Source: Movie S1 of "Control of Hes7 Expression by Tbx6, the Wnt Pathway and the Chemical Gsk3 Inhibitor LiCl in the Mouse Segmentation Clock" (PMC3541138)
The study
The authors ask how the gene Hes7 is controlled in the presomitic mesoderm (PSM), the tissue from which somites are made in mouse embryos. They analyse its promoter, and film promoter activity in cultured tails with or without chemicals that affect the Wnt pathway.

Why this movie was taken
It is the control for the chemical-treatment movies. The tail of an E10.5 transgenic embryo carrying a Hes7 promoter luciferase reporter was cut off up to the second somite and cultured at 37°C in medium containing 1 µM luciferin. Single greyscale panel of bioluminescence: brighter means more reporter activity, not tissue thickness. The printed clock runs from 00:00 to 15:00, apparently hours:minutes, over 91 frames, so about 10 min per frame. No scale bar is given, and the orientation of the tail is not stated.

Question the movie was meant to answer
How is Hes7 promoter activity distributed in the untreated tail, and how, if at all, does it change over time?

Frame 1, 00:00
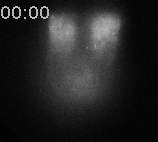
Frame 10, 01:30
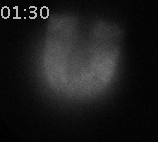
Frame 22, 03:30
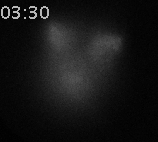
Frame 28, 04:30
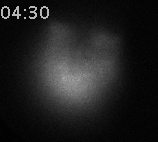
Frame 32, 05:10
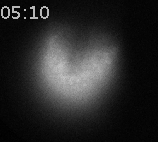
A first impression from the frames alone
The amplitude profile along the PSM flips: the first wave is strongest anteriorly, later waves are strongest in the posterior and mid PSM. Seen: at 00:20 the anterior bands far outshine the posterior domain. At comparable 'bands plus restarting midline' phases the two are about equal by 06:20, and the posterior domain exceeds the fading bands by 06:50-07:10. The second wave is weak everywhere, and the third and fourth then become much stronger. The notes record the rise in output but not this change in where it is greatest. Inference: the explant may reset its signalling, for example higher posterior Wnt/FGF-dependent drive or better local synchrony after dissection, or weaker anterior Notch-dependent boosting of each pulse. The bright anterior signal at 00:20 shows that luciferin was not limiting there. However, the cut surface is presumably anterior, so slower luciferin entry posteriorly could produce part of the effect. This matters because a Wnt drug added in the first cycles would be judged against a drifting baseline.

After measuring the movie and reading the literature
Clock-gene glow shifts tailward in cultured tails
In one untreated cultured mouse tail the clock-gene glow is at first far brighter near the cut end and later about even along its length, a drift that may come from handling, from where the wave was when filming began and from tissue shrinking, but whose cause was not tested.

The cause of this drift could not be tested: there is one untreated tail, no constitutive reporter and no transcript measurement.

Hes7 promoter activity starts at the tail tip and sweeps forward in repeated waves. In that one tail, the wave present at the start is far brighter near the cut end, while later waves are as bright or brighter further back. At matched moments, when two anterior bands coexist with a new midline spot, the band-to-posterior peak ratio falls from 2.0 to about 1.15, 0.96 and 0.94. But 'flip' is too strong. The tail shortens and its anterior end loses sharpness about sixfold. With integrated light and a midpoint that moves with the tissue, the ratio goes from 1.79 to 1.03: the profile evens out. And the first wave crossed the posterior before filming, so its own profile is unknown.

In the five drugged tails opened, the matched peak ratio falls clearly in two (20 mM LiCl; 1 µM XAV939), falls then rebounds in one (40 mM LiCl), and cannot be measured in two. Total light falls early in all six movies and recovers strongly in four. In the XAV939 tail the first wave is bright posteriorly (143, or 92 by the third frame), falls to 30 by 01:30 and reaches 241 by 05:00. So the first wave need not be brightest anteriorly. That, and the transfer of tails already in luciferin, argues against slow luciferin entry at the tip.

I favour a transient after mounting, sampled by waves of arbitrary starting phase and exaggerated by shortening and defocus, at only about 50%. Several results oppose it. In the control the early fall is mainly anterior (posterior about 90 to about 60). In the 40 mM LiCl tail the posterior brightens while total light falls. The right arm shows a steadier decline within waves than the left. A uniform fall in synthesis moved the ratio only about 10% in a toy model. A real change of axial drive stays at about 25%, geometry and focus alone at about 15%. Nothing here separates Wnt, FGF, Notch or synchrony.

The paper already plots the pattern in Fig S6A, though the passages I read discuss bands and periods. Its control first cycle is about 3.05 h against 2.5 h later. Anterior brightening of Hes7 waves is known from ES-derived tissue (PMC5869006). The classic reporter papers were not reached.

What remains is a caution: in this control tail, amplitude in the first 3-5 h is not a stable baseline. Several controls, a constitutive luciferase tail, and Hes7 intron staining at 0, 3, 6 and 9 h would decide the cause.

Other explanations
(a) Real change in axial promoter drive (more posterior Wnt/FGF drive or less anterior Notch-dependent boost): about 25%. For: the matched peak ratio also falls in S2 (side means about 0.95, 1.13, 0.77, 0.78) and S5 (2.2, 1.0, 0.85, 0.57); integrated light still changes in S1 (1.8 to 1.0), S2 (1.22, 1.09, 1.19, 0.93, 0.85) and S5 (0.49 at f1 in another phase, then 1.70, 1.00, 0.92, 0.80); the S1 posterior trough rises from 64 to 148-167. Against: S3 shows no steady fall (0.97, 0.61, 0.80, 0.84); both repeats are drugged and LiCl itself makes a posterior band; no transcript data.
(b) Geometry and focus alone: about 15%. For: fixed and moving cuts differ greatly; sixfold loss of anterior sharpness. Against: they do not explain the threefold rise of total light.
(c) Slow posterior luciferin entry: about 5%. Against: posterior bright at 00:00 in 2 movies (S5, S6) and then dimming; earlier luciferin exposure. Not directly tested in S1.
(d) Better local synchrony: not testable at this resolution; posterior peak/trough fold was 1.56 for wave 1 and 1.07-1.36 later, which gives no support. About 5% for this and anything else.

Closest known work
Nearest: PMC3541138 (source, opened), Fig S6A plots the same pattern without comment in the passages read.
Next: PMC5869006 (passages opened), Hes7-luciferase waves in ES-derived tissue grow brighter near their end, likened to Hes7 upregulation at S-1. Same: anterior brightening, as in the 00:20 bands. Differs: no drift of the profile with culture time in the passages read; its own E10.5 explant plot (Fig 7K) was not viewed.
PMC7717904 (passages): Fgf4 loss lowers posterior Hes7 transcription, so a posterior FGF effect is plausible; fixed embryos, no culture drift.
PMC4752819 (passages): collective amplitude rises in randomised dissociated cells; not an intact tail. PMC8048467 (31) and PMC9340547 (38): nothing matching. PMC4173035 (32): search terms absent.
Left as new: only the numbers for this drift, not the pattern. Masamizu 2006, Takashima 2011 and Niwa 2011 did not come up and were not read.

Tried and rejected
Automatic posterior-box tracking misplaced the box in early frames and often took the pixel next to the box as 'band'; band ratios were replaced by hand-set windows with true local maxima; its trough values are used only after f9. Fixed rows and a fixed cut exaggerate the shift as the tissue shortens. Set aside as sole causes: saturation, duplicated frames, background drift. Posterior luciferin starvation is unlikely but not tested in S1. A uniform synthesis envelope alone was too weak in a toy model. S7 was too saturated and S6 too dark to measure. My first version gave only the left-arm wave ratios and did not report that S1's early dimming is mainly anterior or that S3's posterior brightens; both count against a whole-tail dip and are now included.

